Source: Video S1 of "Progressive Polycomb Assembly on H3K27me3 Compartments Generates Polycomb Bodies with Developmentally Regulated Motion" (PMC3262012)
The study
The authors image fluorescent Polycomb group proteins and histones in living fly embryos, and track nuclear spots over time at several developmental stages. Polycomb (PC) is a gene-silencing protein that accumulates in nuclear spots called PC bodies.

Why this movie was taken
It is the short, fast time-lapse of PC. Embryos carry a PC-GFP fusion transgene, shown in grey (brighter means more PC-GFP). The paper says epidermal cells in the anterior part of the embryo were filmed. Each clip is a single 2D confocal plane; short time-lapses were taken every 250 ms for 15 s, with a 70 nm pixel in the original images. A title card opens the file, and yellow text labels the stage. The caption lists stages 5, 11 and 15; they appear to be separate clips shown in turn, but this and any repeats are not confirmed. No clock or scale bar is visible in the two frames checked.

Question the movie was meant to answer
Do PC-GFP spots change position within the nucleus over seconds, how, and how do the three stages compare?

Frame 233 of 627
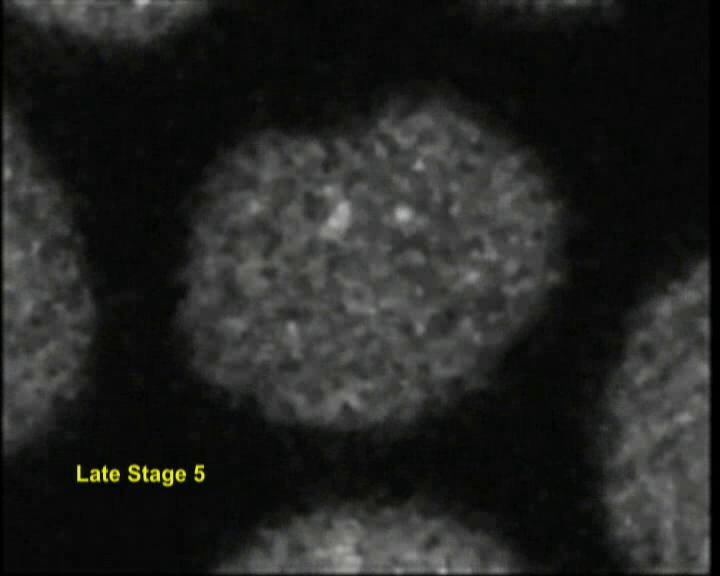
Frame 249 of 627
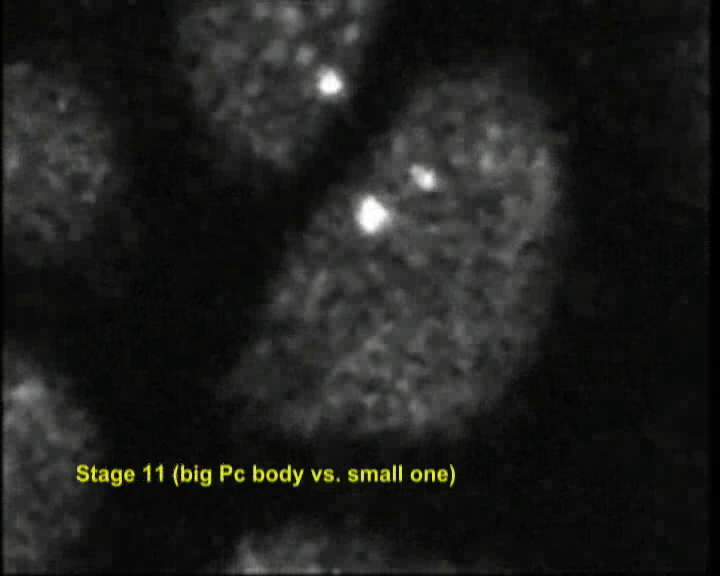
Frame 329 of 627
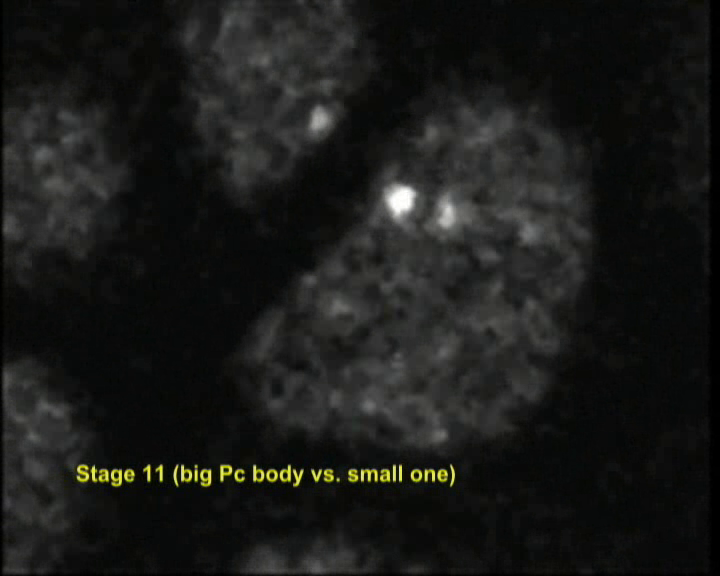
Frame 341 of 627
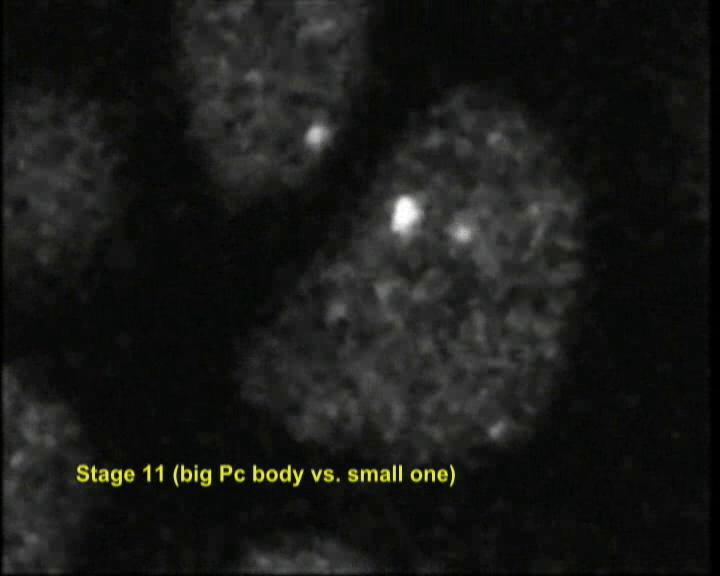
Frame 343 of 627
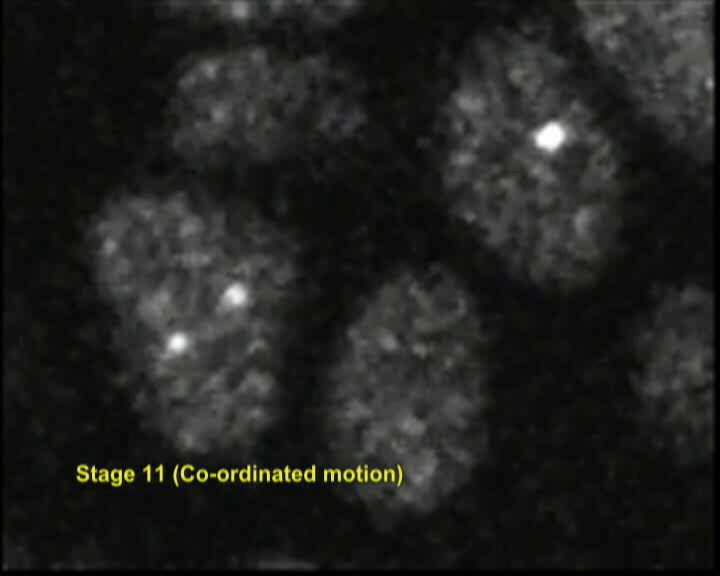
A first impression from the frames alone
The small PC body pivots around the big one in one prevailing direction while their spacing changes much less. Seen: across the sampled frames the line joining the bodies turns by roughly 50 degrees overall, almost always in the same sense. Their separation only fluctuates, by very roughly a fifth either way, and the nucleus turns only a few degrees. My notes stressed independent wandering, but free wandering should vary spacing as readily as angle. Inference: a linker of limited length, such as a chromatin loop hinged at the anchored big body, may hold the distance while allowing a swing. Local nuclear strain (separate finding) or tilt out of the plane could produce the same path.

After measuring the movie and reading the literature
Two Polycomb spots turn; no hinge shown
In one pair of Polycomb spots, the line joining them turned about 47 degrees in roughly 15 seconds while their spacing varied no less than in other pairs of similar spacing, so the turn is real but it gives no evidence of a hinge or linker.

What would settle a hinge, 3D tracks of many pairs or labelled loci, is not in this file, so the cause of the motion is untested. What can be seen is one pair of Polycomb bodies in one stage 11 nucleus. The bearing of the faint body from the bright one changes by about 47 degrees while the mean spacing stays near 1 um. The nucleus turns about 5 degrees the other way, so this is not nuclear rotation.

The turn is not steady. The bearing is flat at about 32 degrees for half the clip and swings in the second half; 25 of 46 single steps go in the prevailing sense. In the frame of the nucleus both bodies shift by about 0.5 um, which argues against a fixed hinge, though the outline fit is poor late on and in the raw image the small body moves twice as far. An arc and a straight pass cannot be told apart: a true arc with correlated noise would favour the line this much in 12% of runs. The small body is dim and smeared just before the main jump.

The linker idea needs spacing that is unusually steady. Among 11 other pairs of similar spacing, 5 are steadier, and 4 have a larger tangential-to-radial ratio. At 5 s the squared spacing change, 0.043 um2, is about the paper's stage 11 average. Three results lean the other way. The turn is the largest of 30 pairs. A matched random walk gives a turn this large with spacing this steady in 1.5% of runs, although either alone is common (11% and 24%) and the pair was picked by eye. At 10 s its spacing change, 0.021 um2, is below the paper's average of about 0.07. A body in the neighbouring nucleus gives even higher ratios (2 of 2 pairs, 3.19 and 2.30), but with larger absolute spacing changes and whole-nucleus drift, so it is only a partial control. The automatic pairs are uncurated, mix stages and proteins, and share bodies.

The authors show this pair in Fig S3B and state that the weak body moves relative to the intense one. Fig S8B and Fig 5E show that weak bodies move more. Their pair measure, MSC, uses distance only, in Figs 6 and S6 too. In this pair distance captures 14% of squared relative displacement at 7.7 s, a caution drawn from one chosen case.

Conclusion: a real relative motion, already illustrated in the source; most likely ordinary drift (about 65%); hinge not supported, slack tether not excluded.

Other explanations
Limited-length linker hinged at the big body, about 12%. For: largest turn of 30 pairs, net spacing unchanged, arc not excluded (12%), low spacing change at 10 s. Against: spacing steadiness ordinary for the distance (5 of 11 steadier), big body shifts in the nuclear frame.
Local shear or coordinated chromatin flow at a deforming margin, about 15%. For: outline fit worsens late, when the turn happens. Against: no independent chromatin marker in this clip; untested.
Identity swap or out-of-plane motion as main cause, about 8%. For: dim smear then jump, single plane. Against: Fig S3B follows it as one body, and the turn continues after the jump.
Rigid nuclear rotation: ruled out as the main cause, about 5 deg and opposite in sense.

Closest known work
Nearest: PMC3262012 (source, opened): same pair and same relative motion in Fig S3B; differs in measuring distance change only. Left as new: the angle measurement for this one pair, nothing about cause.
PMC9882297 (passages opened): pairs of linked loci in live fly embryos, with separation-dependent relaxation and long-range velocity correlations; passages read do not test pivoting.
PMC10022681 (passages opened): human chromosome 19 loci and territory orientation relative to the nuclear radius; not pair rotation over seconds.
PMC8294847, PMC5583259 (abstract openings only): homolog pairing in live flies; two-locus trajectories; related methods.

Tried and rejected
My first draft called the cross-nucleus pairs decisive; withdrawn, because their absolute spacing varies more and whole-nucleus motion enters. It also said a line fits better than an arc; withdrawn after the correlated-noise test (12%). First tracker failed, replaced. First registration and first pair survey were contaminated by label text, redone. Matching Fig 4H to this pair failed. Video S2 clips, with merging and splitting bodies, were not tracked.

